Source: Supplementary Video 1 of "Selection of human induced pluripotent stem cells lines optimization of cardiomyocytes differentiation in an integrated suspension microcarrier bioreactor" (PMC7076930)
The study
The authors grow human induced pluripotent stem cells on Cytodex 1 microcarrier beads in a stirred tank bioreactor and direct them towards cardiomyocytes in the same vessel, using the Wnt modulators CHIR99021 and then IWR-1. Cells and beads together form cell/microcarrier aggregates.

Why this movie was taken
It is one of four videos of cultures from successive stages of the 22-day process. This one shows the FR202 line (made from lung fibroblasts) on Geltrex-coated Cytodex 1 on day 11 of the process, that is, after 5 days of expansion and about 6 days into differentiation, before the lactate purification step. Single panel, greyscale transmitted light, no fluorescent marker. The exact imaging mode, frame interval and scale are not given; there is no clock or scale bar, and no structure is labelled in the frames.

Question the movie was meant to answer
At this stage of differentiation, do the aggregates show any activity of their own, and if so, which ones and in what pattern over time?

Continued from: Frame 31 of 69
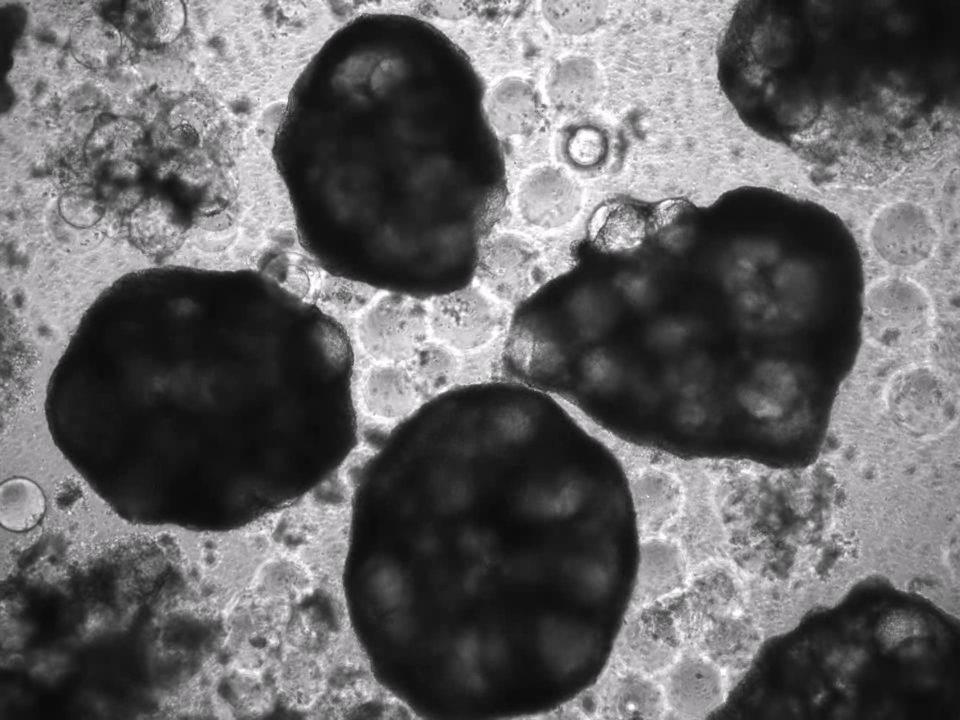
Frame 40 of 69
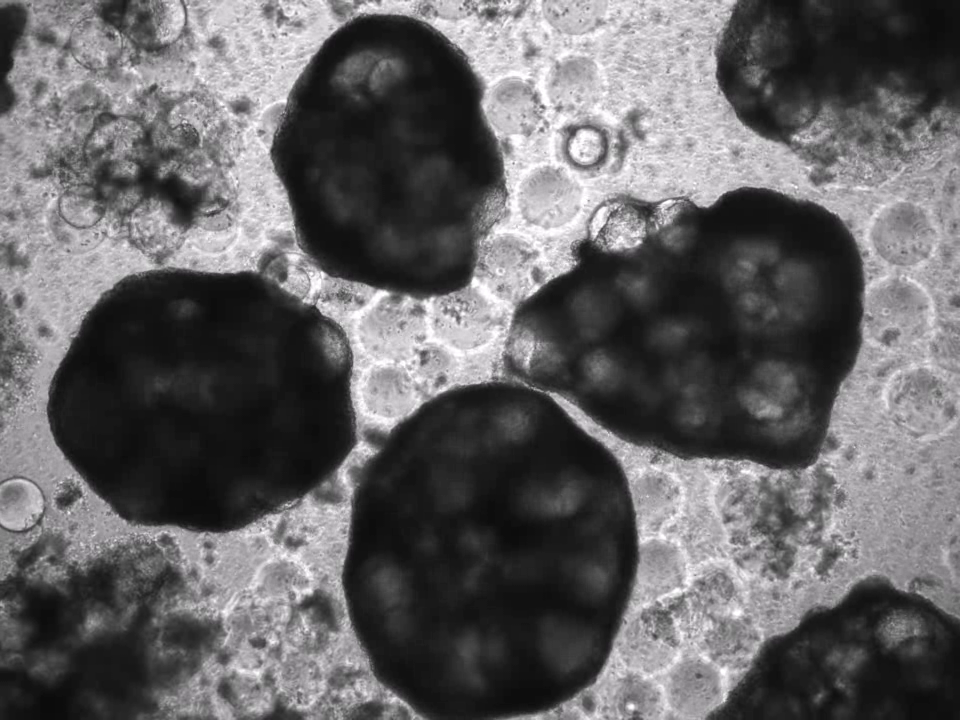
All four central aggregates now repeat at their own intervals, which strengthens the case for separate pacemakers. The tapered aggregate finishes relaxing, then makes a fifth excursion toward its surface beads between about frames 34 and 36, again 7 to 8 frames after its last. It is already slipping slowly back, and widening, when the rounded aggregate draws in its outer and upper margins for a fourth time. That pull is largely complete by frame 39, about 12 frames after the previous one. The near-coincidence of their last beats has therefore come apart, as unequal rates without electrical coupling would predict. Pacemaking cells in each tissue probably depolarise to threshold at different speeds, perhaps through differing ion-channel or calcium-cycling maturity.

The lower aggregate completes its fourth pull near frame 34, about 9 frames after the third, and widens again by about frame 38; its far margin is then drawing in once more. It contracts just before the tapered tissue does, whereas its first pull came after, so contact with that tissue does not set its rate. The upper aggregate holds its third contraction to about frame 34, then relaxes fully by frame 36, before the rounded tissue pulls. Its small move away from the tapered tissue is thus the end of its own cycle, not a response to its neighbour.

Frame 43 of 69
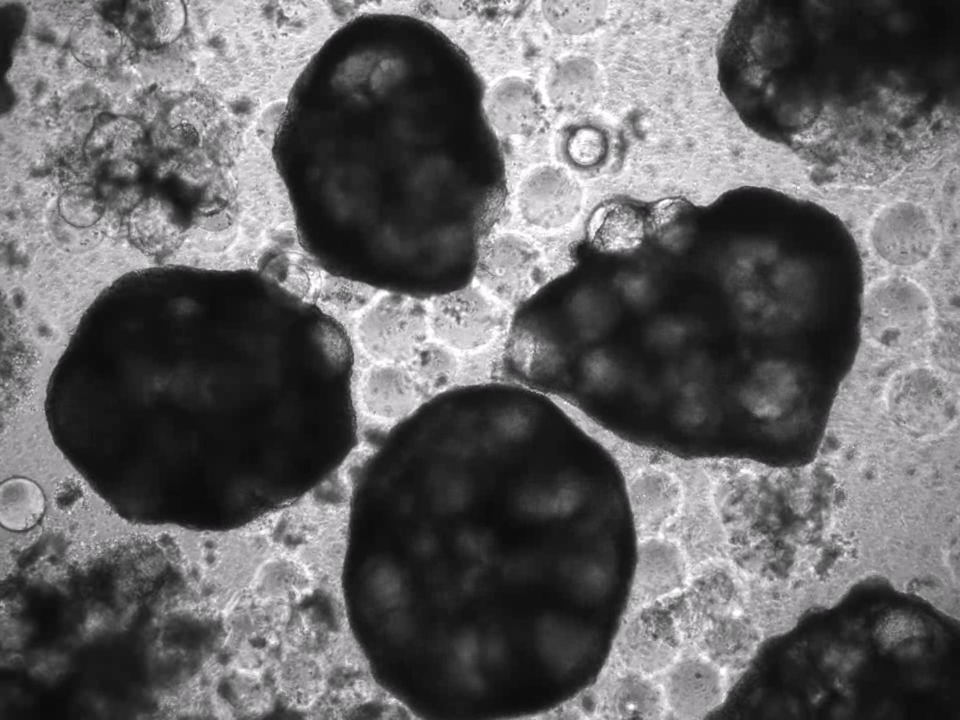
The four central aggregates are spread across their cycles: the rounded one relaxes from its fourth contraction, the lower one pulls for the fifth time, and the tapered and upper ones fire in the last step. The rounded tissue's outer and upper margins ease outward over about three frames, while its inner bead moves less, so it widens as after earlier pulls.

The tapered tissue first slips a little further from its tip, then makes a sixth excursion toward its surface beads, almost entirely in the last frame step, with its blunt lower corner and embedded beads following and its area falling by about 0.5%. That is about 8 frames after its last. Its pacemaking cells probably regain threshold after roughly two-thirds of the rounded tissue's cycle; if so, the two should nearly coincide again around frame 50, a test of steady rhythms.

The upper aggregate's margin facing the rounded tissue draws in for a fourth time, about 12 frames after the third, when the rounded tissue has almost finished widening; its delay behind that tissue is about 5 frames, against 3 at the start. The lower aggregate contracts between frames 41 and 42, about 8 frames after its fourth pull, ahead of the tapered one. The loose clump beside the upper aggregate twitches a third time from about frame 41, 16 frames after its second twitch, a rate that none of the four large tissues shares.

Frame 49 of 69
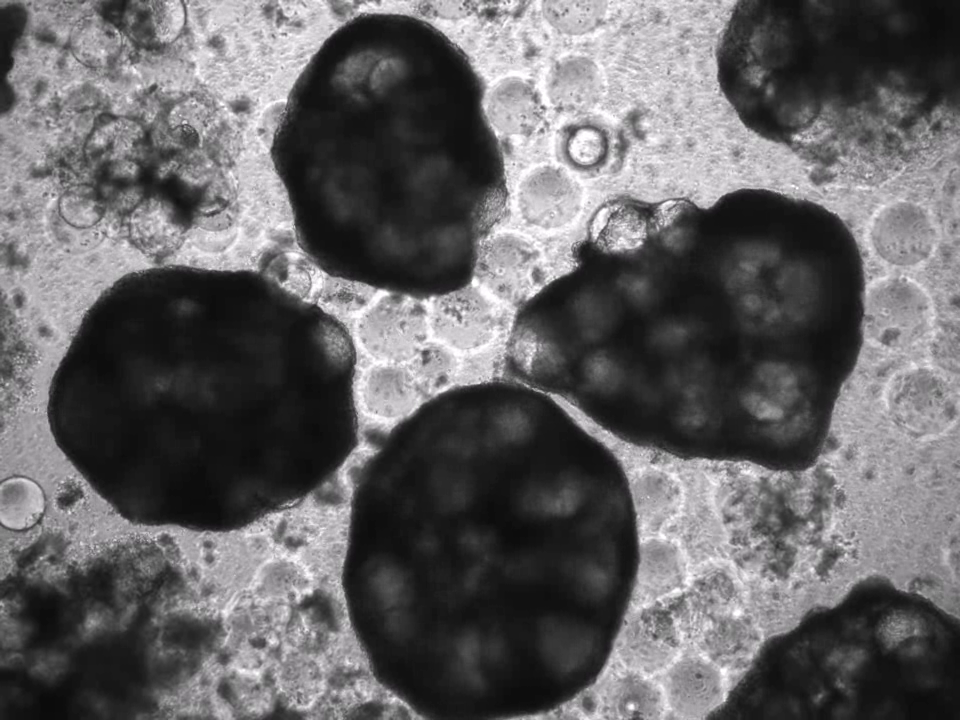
The tapered aggregate spends this interval relaxing from its sixth excursion, slipping back from its tip and surface beads over about five frames, although the excursion itself built up almost in one step. It regains its area as it goes, so it widens as well as rocking back, probably as calcium is cleared and stretched tissue recoils. Its slip away from the tip quickens in the last step as its tip end draws in, which in earlier cycles came just before the next excursion.

The upper aggregate holds its fourth contraction, most drawn in near frame 46, then relaxes by frames 48 to 49. The lower one widens after its fifth pull, then shifts toward the tapered tissue as its far margin draws in near frame 48, its usual prelude to the next contraction; it does so against the tapered tissue's retreat, so it isn't simply dragged.

The rounded aggregate stays near its relaxed shape until the last step, when its outer margin draws inward, starting a fifth pull about 11 to 12 frames after the fourth. So far its inner side bulges the same way, as at the start of its earlier pulls. Its timing fits the predicted coincidence near frame 50, but the tapered tissue has not yet fired, so that test remains open.

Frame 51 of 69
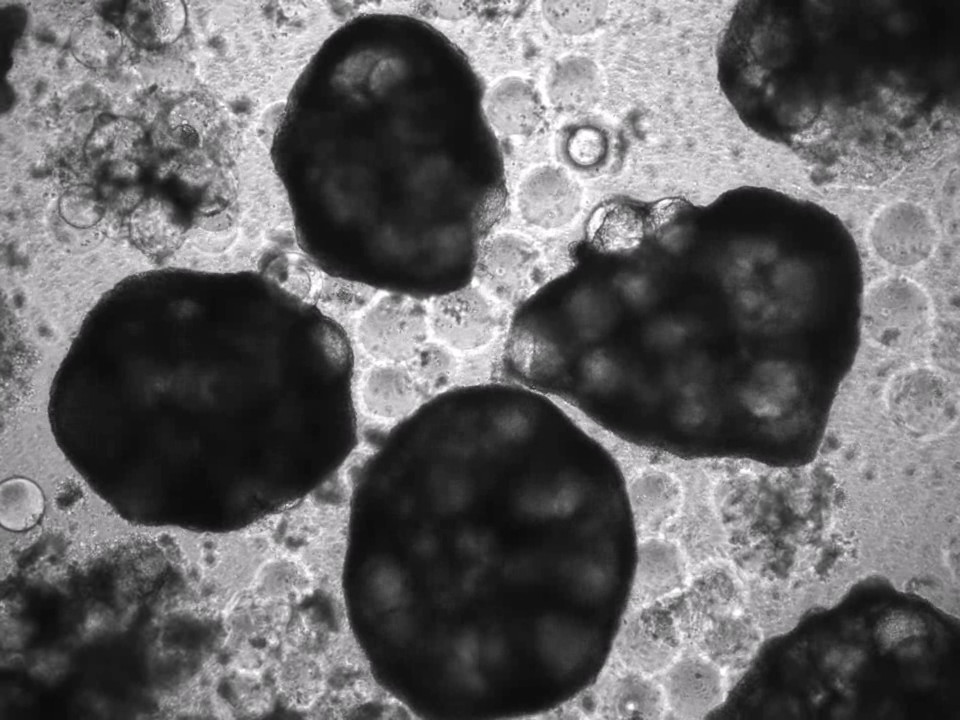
The tapered, rounded and lower aggregates all contract within about two frames. The tapered one fires its seventh excursion, moving toward its tip and surface beads almost entirely in the last frame step and shrinking by about 0.6%, about 8 frames after the sixth. The rounded aggregate's upper and outer margins draw in further while its inner bead comes back the opposite way, so the fifth pull is a true narrowing, with about 0.7% less area than two frames earlier. The lower aggregate's side facing the tapered tissue pulls in for the sixth time, about 9 frames after the fifth, and its area falls by about half a percent.

The tapered and rounded tissues therefore nearly coincide again about 23 frames after their last coincidence, close to the frame 50 prediction: three tapered beats to two rounded ones. This fits separate pacemaking cells reaching threshold at steady rates. Mechanical locking at 3:2 could look the same: cardiac spheroids pressed between plates can synchronise mechanically without electrical contact, though unpressed ones beat independently (PMC8313529).

The lower tissue joins this coincidence by its own route, since it contracted midway through the tapered tissue's cycle near frame 25. The upper aggregate stays relaxed, so the shared timing does not spread through the whole group.

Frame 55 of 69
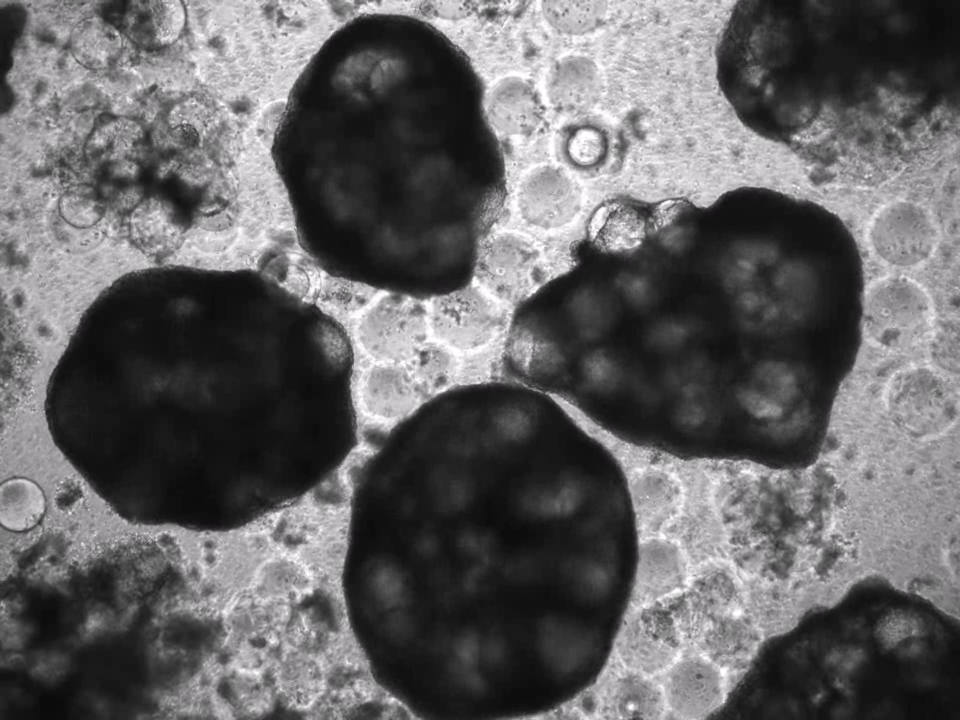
The rounded, tapered and lower aggregates relax together after their near-coincident beats. The rounded tissue's outer and upper margins ease outward over about three frames, while its inner bead moves less, so it widens as after every earlier pull. Calcium is probably being cleared and elastic tissue recoiling, with no obvious loss of force from beat to beat. The tapered aggregate slips back about half-way from its seventh excursion and regains nearly all the area it lost, and the lower aggregate widens from its sixth pull, then starts to shift toward the tapered tissue again.

The upper aggregate contracts a fifth time in the last step: its margin facing the rounded tissue draws in and it shifts slightly toward the tapered one, about 12 to 13 frames after its fourth pull. Its delay behind the rounded tissue is now about 6 frames, up from 3 at the start, and the rounded tissue has already finished widening. A push through the intervening beads should keep a fixed delay, so this drift points to pacemaking cells of the upper tissue's own.

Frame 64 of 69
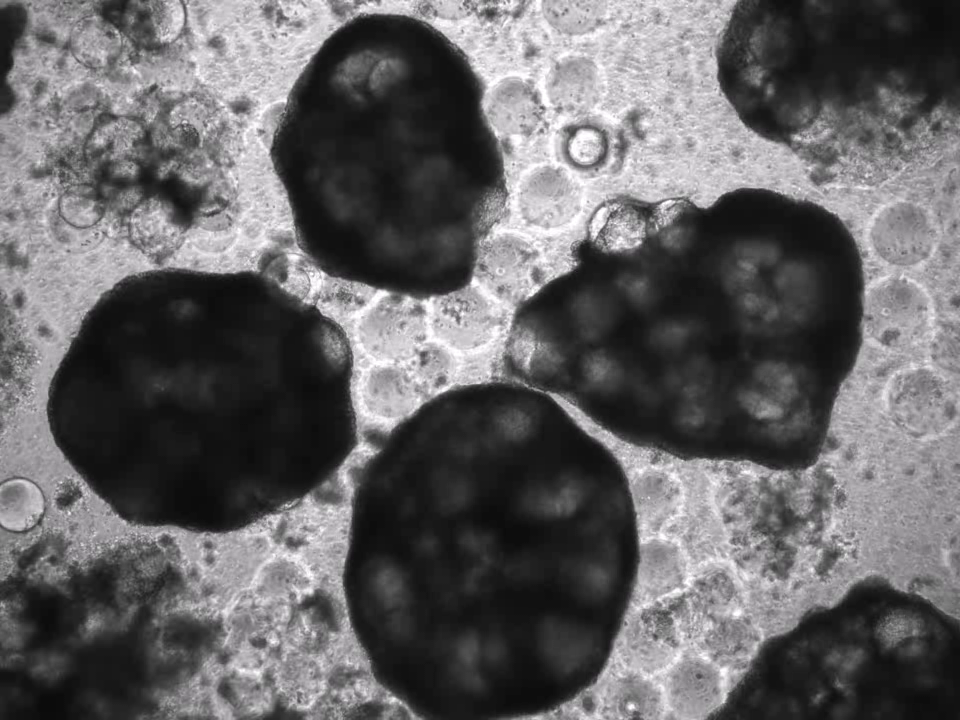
The tapered and rounded aggregates have come apart in time again after their near-coincidence around frame 50, each at about its usual interval. The tapered one makes a full-sized eighth excursion toward its surface beads between frames 57 and 60, about 8 frames after its seventh, and has slipped back by frame 64. The rounded one contracts a sixth time just after: its outer and upper margins draw in mostly between frames 60 and 62, about 12 frames after the fifth pull, and its area falls by about 1%.

The tapered tissue leads by two to three frames here, the same as at the matching beat near frame 35. Three tapered cycles and two rounded ones both last about 23 frames, so no drift can be resolved between them, and this pair alone cannot separate independent pacemakers from mechanical 3:2 locking.

The lower aggregate contracts a seventh time near frame 58, now together with the tapered tissue it touches, although earlier it pulled well before or after it. The upper aggregate holds its fifth contraction to about frame 59, then relaxes, so it is again withdrawing from the tapered tissue on its own schedule. The loose clump beside it twitches a fourth time from about frame 57, keeping its interval of about 16 frames. These unrelated rates in the neighbours make separate pacemakers the simpler reading.

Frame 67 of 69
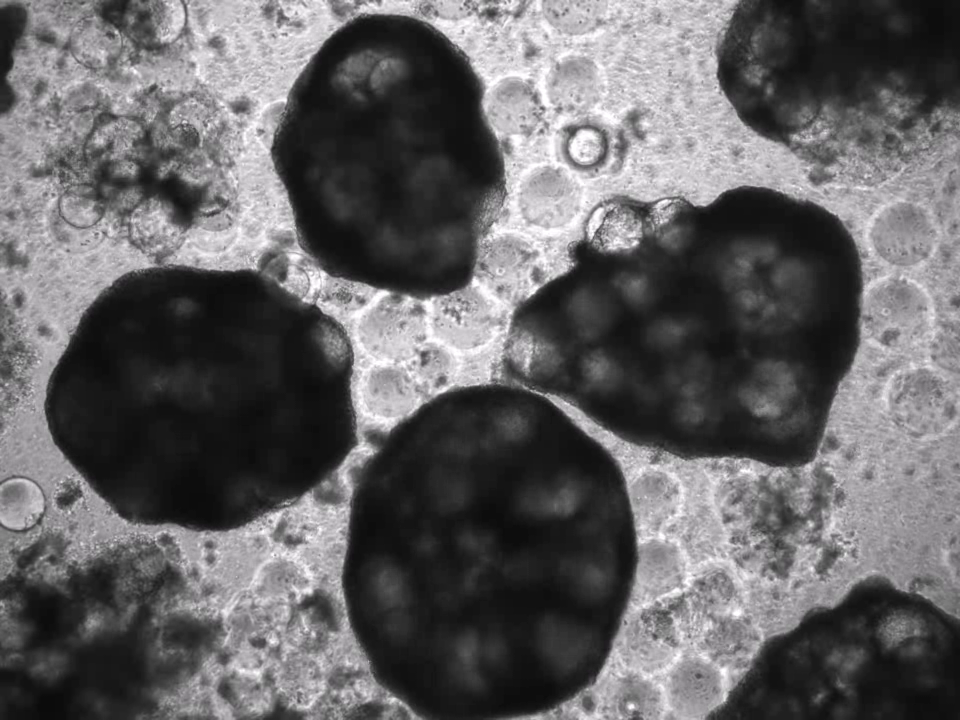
The tapered and lower aggregates contract nearly together while the rounded one finishes relaxing from its sixth contraction. The tapered tissue first slips quickly away from its tip up to frame 65, then makes its ninth excursion toward its tip and surface beads over the next two steps, about 8 frames after its eighth, with its blunt lower corner and embedded beads following and its area falling by about 0.6%. The lower aggregate's side facing it draws in for the eighth time between frames 66 and 67, about 8 frames after the seventh. The rounded tissue's outer and upper margins ease back out, mostly by frame 66, so it widens again as calcium is probably cleared.

The tapered excursion comes between 5 and 6 frames after the rounded pull, the same gap as at the matching point near frame 43. Their relation therefore repeats every three tapered and two rounded beats within the sampling limit, which leaves both 3:2 locking and a chance ratio of independent rates open.

The upper aggregate, relaxed since about frame 61, begins to draw in its margin facing the rounded tissue in the last step, when the rounded tissue has already stopped widening.

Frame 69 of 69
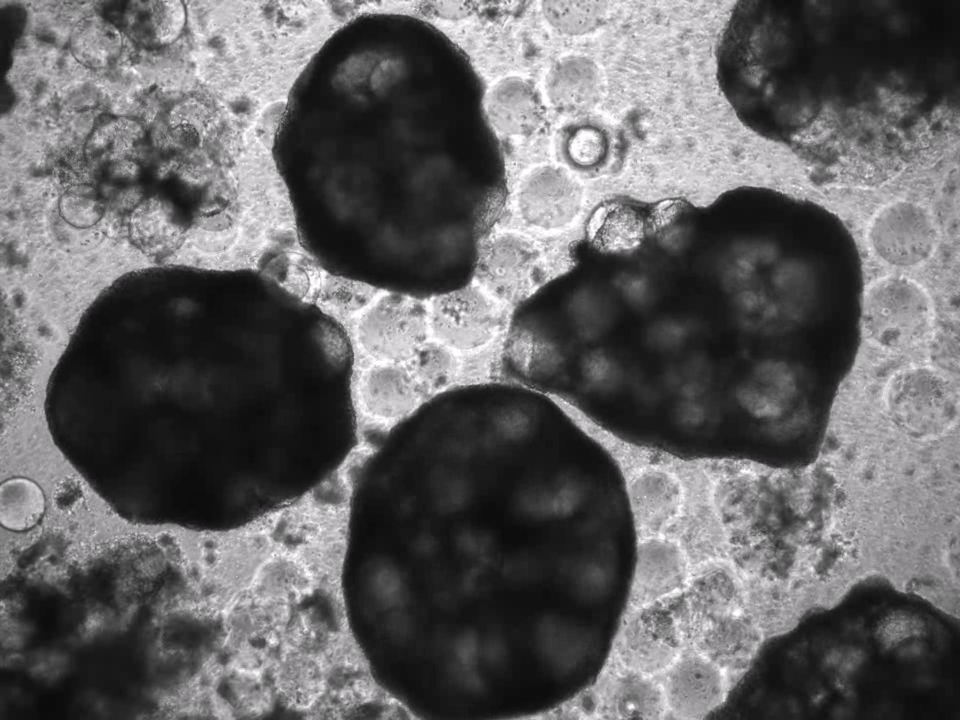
The upper aggregate contracts for a sixth time as the movie ends. Its margin facing the rounded tissue draws in, it shifts slightly toward the tapered one, and its area falls by about 0.3%, while the rounded tissue lies fully relaxed between beats. The upper tissue now starts about 7 frames after the rounded one's pull, against 3 at the beginning, so a push cannot explain it; it has its own rhythm. The tapered aggregate is relaxing from its ninth excursion: it has regained most of its lost area and slipped back about a quarter of the way. The lower aggregate widens from its eighth pull.

Over the whole movie, all four central aggregates contract repeatedly, each at its own interval: the tapered one nine times, about every 7.7 frames; the lower one eight times, about every 8.4; the rounded and upper ones six times each, about every 11.5 and 12.3. Two aggregates cut off by the field edge also move rhythmically, about every 7 and 9 frames, and even a loose clump twitches every 16. Fast pulls, slower recoveries and unrelated intervals fit spontaneously beating cardiomyocytes with a separate pacemaker in each tissue. The smaller movements probably reflect less muscle, contraction out of the focal plane or firmer contact, not silence.

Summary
Human pluripotent cells have built dense tissues around Cytodex 1 beads and, about six days into Wnt-directed differentiation, every aggregate that can be followed moves rhythmically. In heart muscle, pacemaking cells depolarise spontaneously, calcium release drives sarcomere shortening, gap junctions spread the excitation, and calcium removal permits relaxation. None of these steps is labelled here.

All four central aggregates lose about 0.5 to 1% of their projected area at each beat and regain it. The rounded one narrows most, as its outer margin draws in, near frames 5, 16, 27, 39, 51 and 62. The tapered one shrinks while it rocks toward its tip and surface beads, near frames 6, 13, 21, 28, 36, 44, 51, 59 and 67. The lower one contracts near frames 8, 16, 25, 34, 42, 51, 59 and 67. The upper one starts to draw in its margin facing the rounded tissue near frames 6, 18, 30, 43, 55 and 68. Pulls usually take one to three frames and recoveries longer. Beads lying clear of the tissues stay still, arguing against drift or bulk flow; some touching them are jostled.

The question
Yes. All the aggregates show repeated activity of their own, not just one or two, and each has its own steady interval: about 7.7 frames (tapered), 8.4 (lower), 11.5 (rounded) and 12.3 (upper). Two aggregates cut off by the field edge move about every 7 and 9 frames, and a loose clump beside the upper aggregate twitches about every 16. There is no shared beat. Compare frames 14 and 16 for the rounded and lower tissues, 19 and 21 for the tapered, and 29 and 32 for the upper. Spontaneous cardiomyocyte contraction is the best explanation, but cell identity is not shown. Without a frame interval, beats per minute cannot be given.

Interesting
The upper tissue starts about 3 frames after the rounded one's first pull but about 7 frames after its sixth, and the lower tissue slides steadily past the tapered tissue it touches. I am confident that these are separate pacemakers. The tapered and rounded tissues, in contrast, hold a 3:2 ratio with no measurable drift. That could be chance or mechanical locking, since cardiac spheroids pressed between plates can synchronise without electrical contact (PMC8313529). Longer, faster imaging, before and after moving the aggregates apart, would tell.

Contraction seems to sweep through each tissue: the tapered one draws in at its tip first, the lower one on the side away from the tapered tissue, and the rounded one at its outer margin about a frame before its upper margin. The order repeats, but whether it marks a pacemaker site, uneven muscle or uneven grip is a guess. Calcium mapping, then cardiac troponin T staining of cleared aggregates, could decide.

The loose clump looks like debris, yet it twitches four times at a rate none of its large neighbours shares, so a small patch of muscle probably survives there. The movement is tiny and I am only fairly sure. Calcium imaging, or isolating the clump, would test it.

